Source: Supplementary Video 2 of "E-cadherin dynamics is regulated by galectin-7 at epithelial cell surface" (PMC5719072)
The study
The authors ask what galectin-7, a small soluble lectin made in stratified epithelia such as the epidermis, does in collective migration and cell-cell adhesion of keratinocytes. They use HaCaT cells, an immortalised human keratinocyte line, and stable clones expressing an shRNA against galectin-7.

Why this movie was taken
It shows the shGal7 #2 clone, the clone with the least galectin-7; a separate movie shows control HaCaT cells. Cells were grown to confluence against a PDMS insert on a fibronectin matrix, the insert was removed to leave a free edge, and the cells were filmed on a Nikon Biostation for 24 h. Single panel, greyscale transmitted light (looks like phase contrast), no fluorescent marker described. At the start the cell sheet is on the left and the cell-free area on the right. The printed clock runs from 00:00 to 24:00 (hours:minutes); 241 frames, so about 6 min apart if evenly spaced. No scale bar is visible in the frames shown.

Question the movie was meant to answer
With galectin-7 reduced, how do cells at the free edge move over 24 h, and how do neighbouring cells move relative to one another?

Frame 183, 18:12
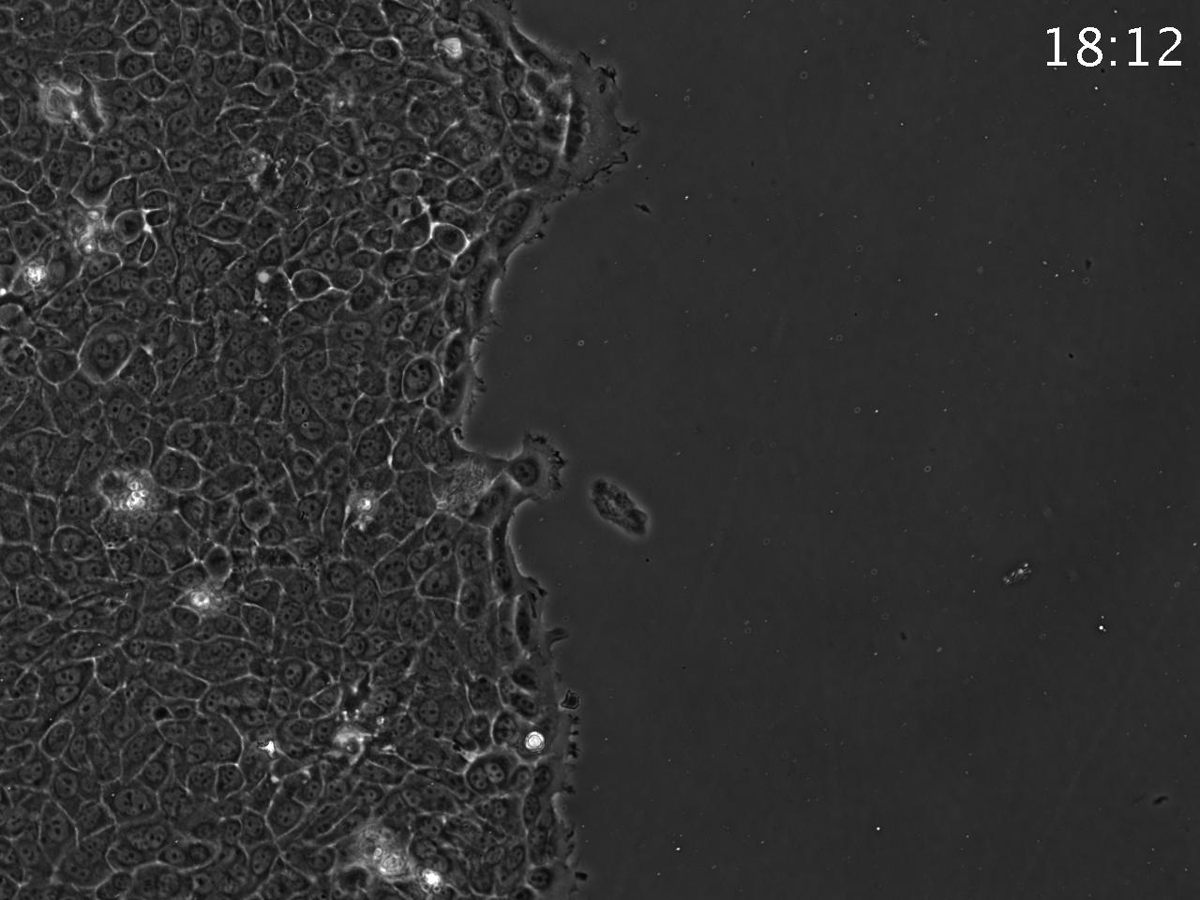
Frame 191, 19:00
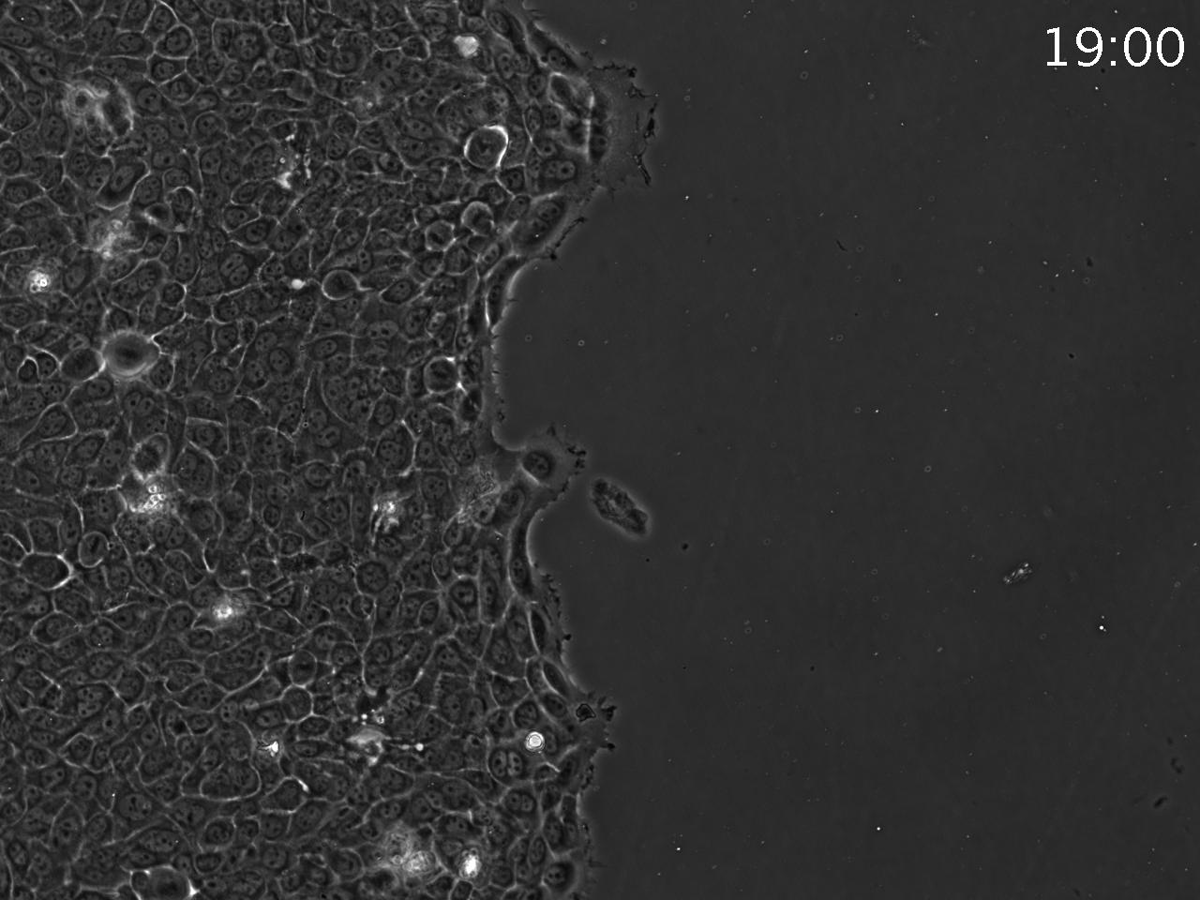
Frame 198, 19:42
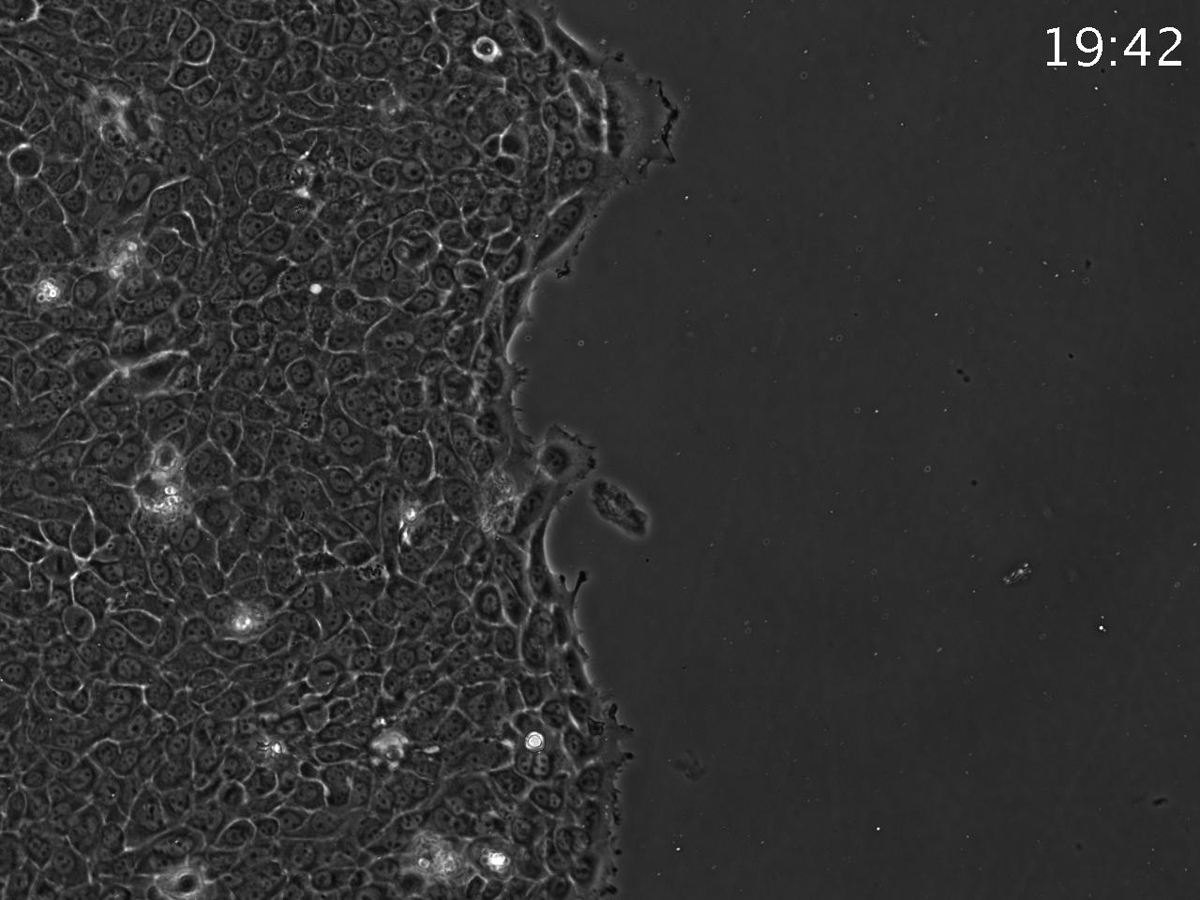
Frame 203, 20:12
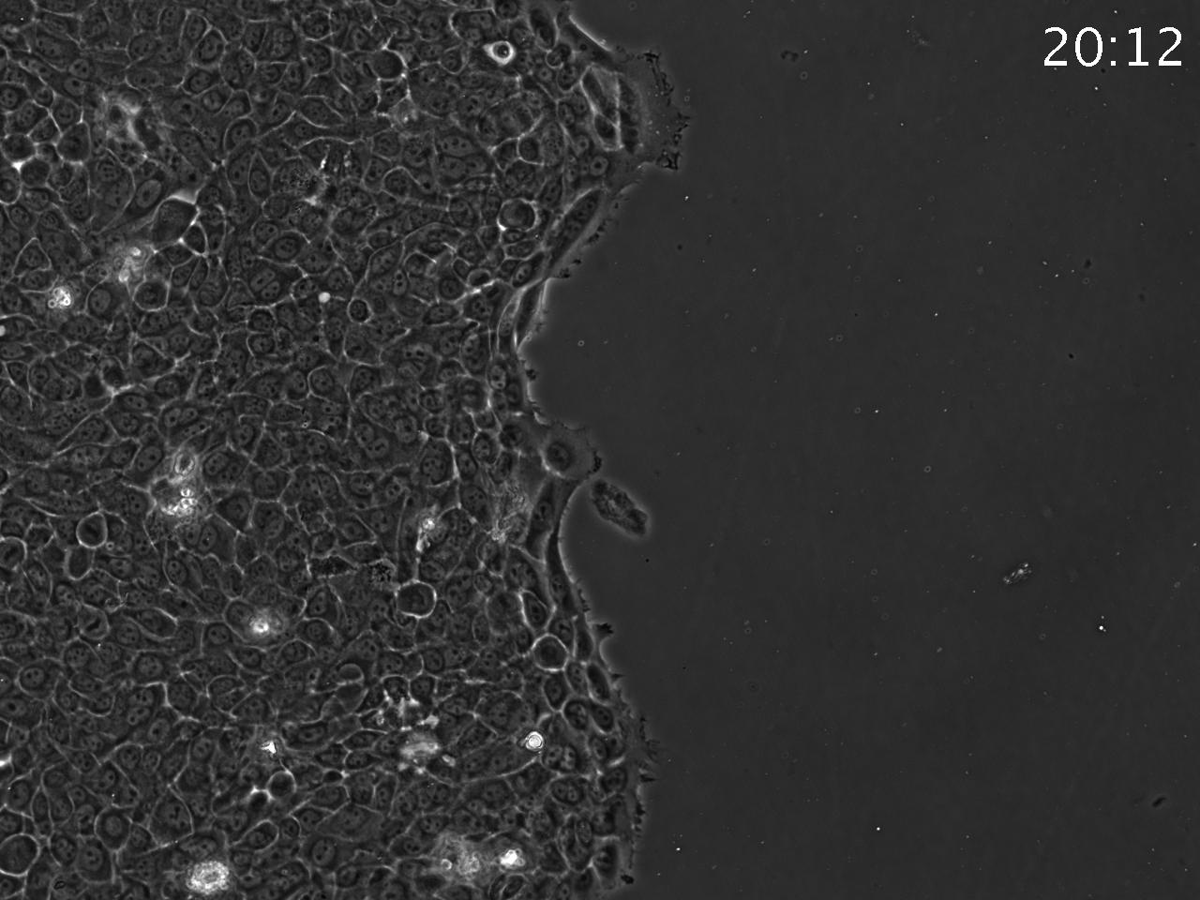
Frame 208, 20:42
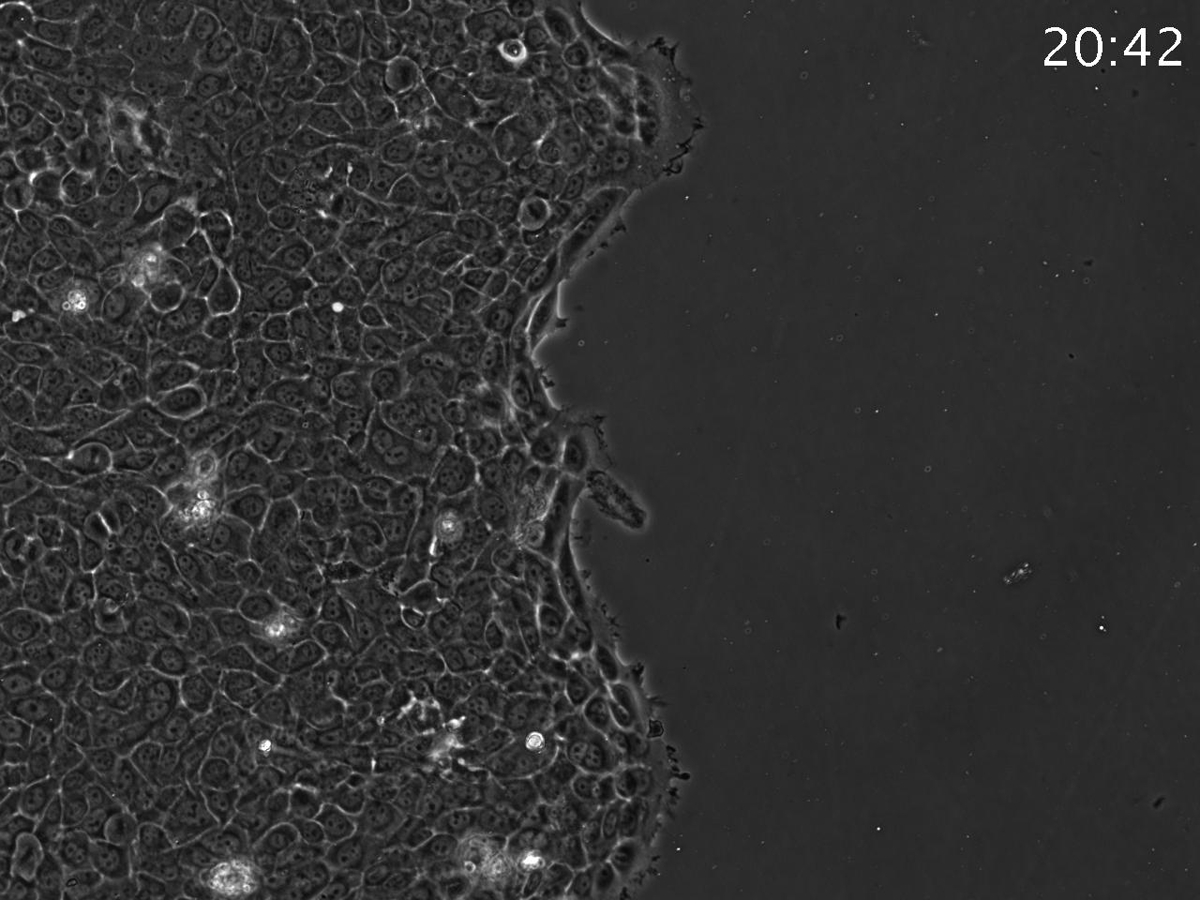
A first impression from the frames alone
Refractile bodies appear one after another beside an existing one, ending as a column of three. Seen: one granular rosette-like body rides in the sheet at 18:12. By 19:00 a cell directly abutting it is a bright ring with a granular halo, and it stays as a second body to 24:00. From about 23:00 to 23:18 a third, darker granular patch forms against the second, and by 23:36 the three lie in a row. My notes used this place only as a moving landmark. Inference: if these are dying cells, death is clustering in space and time, either as a bystander effect or because related (for example polyploid sister) cells fail together. Other options are one cell shedding blebs, local stratification, or a neighbour taking up the corpse.

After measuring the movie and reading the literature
Neighbouring skin cells collapse one after another
In one movie of a moving sheet of galectin-7-depleted skin cells, two separate cells beside an old bright corpse-like body collapsed in place about four hours apart, but outside this hand-picked spot such collapses (1 of 7 next to an older body) fit chance.

What cannot be shown comes first. There is no death marker, so death is inferred. There is one clone movie and one control movie, so no link to galectin-7 can be tested. And the clustering test fails once the column that prompted the question is left out: 1 of 7 remaining onsets was next to an existing body, against 0.31-0.43 expected (P=0.27-0.36), though seven events give little power.

The observation itself holds, with corrections. A bright granular body enters from the left edge, already formed, and moves with the sheet. A small cell directly north of it, with its own nucleus from about frame 143, develops a compact dark round structure. At frames 189-191 this swells into a dark granular disc and becomes a ring, which by about frame 211 has shrunk to a small bright ring that lasts to the end. North of that, an area with at least two nuclei looks ordinary until frame 224, darkens at frame 226 (22:30, half an hour earlier than reported) and becomes a granular patch without visible nuclei. The drop in its mean brightness is brief. So 2 of 2 later members arose from separate cells in place; nothing drifted in and nothing was shed. The third is better called a dark pocket with a granular cap. A further dark pocket opened beside the first body at frames 167-175.

Does one collapse prompt the next? Counting all nine onsets I could identify by eye, three were within 50-60 px of an existing body, against 0.55-0.76 expected (P=0.012-0.029); adding the uncertain pocket gives four of ten (P=0.002-0.007). The third adjacent case is in the lower cluster, where a cell touching a haloed body became a ring and then a bright clump. But two of the three are the chosen column. Six of nine onsets had no catalogued body nearby: 93-809 px away, or none in the field. A cell pressed against the first body divided normally.

The control movie has bright bodies and concentric cell-in-cell-like structures too, with no chain seen, but too few onsets to call it absent.

The paper does not mention death in these movies in the text searched, Figs 1 and 6, or the supplement. The nearest known result opened is contact-dependent spread of ferroptosis (PMC11947162). What is left as new is at most one unmarked, spontaneous sequence. Background death with remains kept in the sheet is the most likely reading; death dyes, lineage tracking and many movies would decide.

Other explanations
The first four are alternatives to the best explanation for the chain as a whole (with its 60% they sum to 100).
1. Contact-dependent death spread (bystander or ferroptosis-like): about 15%. For: 3 of 9 onsets adjacent, P=0.012-0.029; a chain 1 to 2 to 3; a second adjacent onset in the lower cluster. Against: 1 of 7 outside the chosen column, P=0.27-0.36; 6 of 9 onsets isolated; a touching neighbour divides; hours between events.
2. Related or unhealthy sister or multinucleate cells failing together: about 12%. For: body 3's area held at least two nuclei; a giant cell also collapsed. Against: no lineage is visible, and body 1 entered already formed. Test needed, not run: lineage tracking.
3. Cell-in-cell death or uptake by a neighbour, for body 2: about 6%. For: a compact round structure inside an arc-shaped cell, then concentric rings; concentric structures in WT. Against: entry was not seen, and it does not explain body 3.
4. Stratification, a local gap or a lifted patch, for body 3 and the west pocket: about 7%. For: the dark patch is near cell-free background, 43.5 vs 43.9, and its mean recovers by f228. Against, for body 3: nuclei disappear in about 12-18 min and granular remnants stay.
Rejected: lobes of one cell or drifted-in debris (each precursor visible in place); ordinary mitosis (no two daughters, unlike the neighbour at f213-233); stage drift or repeated frames.

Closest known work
Nearest opened: PMC11947162 (passages): ferroptosis spreads between touching cells and needs alpha-catenin contacts. Same: touching cells die in sequence. Differs: light-induced, marked, and in HeLa, SCLC and HT29 cells; here spontaneous, unmarked HaCaT, with no evidence of ferroptosis. Left as new: at most one unmarked, spontaneous sequence in a migrating keratinocyte sheet.
PMC3779319 (passages): apoptosis-induced apoptosis by TNF in fly wing disc; cohort death in mouse hair follicle. Same: dying cells prompt further death. Differs: induced and long-range in the fly.
PMC12528690 (passages): apoptotic cells, including A431, leave membrane 'footprints'; may account for the granular patches. Differs: no serial death.
PMC8609017 (passages): the galectin-7 group's follow-up on EGFR; only a passing remark on death.
Not opened: PMC7150866 (virus-induced bystander apoptosis in HaCaT); PMC3967929 (dying cells protect neighbours); PMC4648412 and PMC7026421 (cell-in-cell and entosis).

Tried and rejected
Bright-body detector: 60 tracks of at least 24 frames in main, 25 in WT, but these mix mitoses, dish particles and bodies, so this is not a death rate and no clone difference is claimed.
Dark-patch detector: 48 vs 7 tracks, mostly shadows beside bright bodies; it listed nothing at body 3's onset, so it failed its own positive control and is not used.
Single-p binomial: 3 of 9 gives 0.02-0.16; replaced by the per-event simulation, which is reported with and without the index column.
Dish particles excluded. Lobe, drift and repeated-frame explanations rejected. The first tracker run printed nothing and was redone.

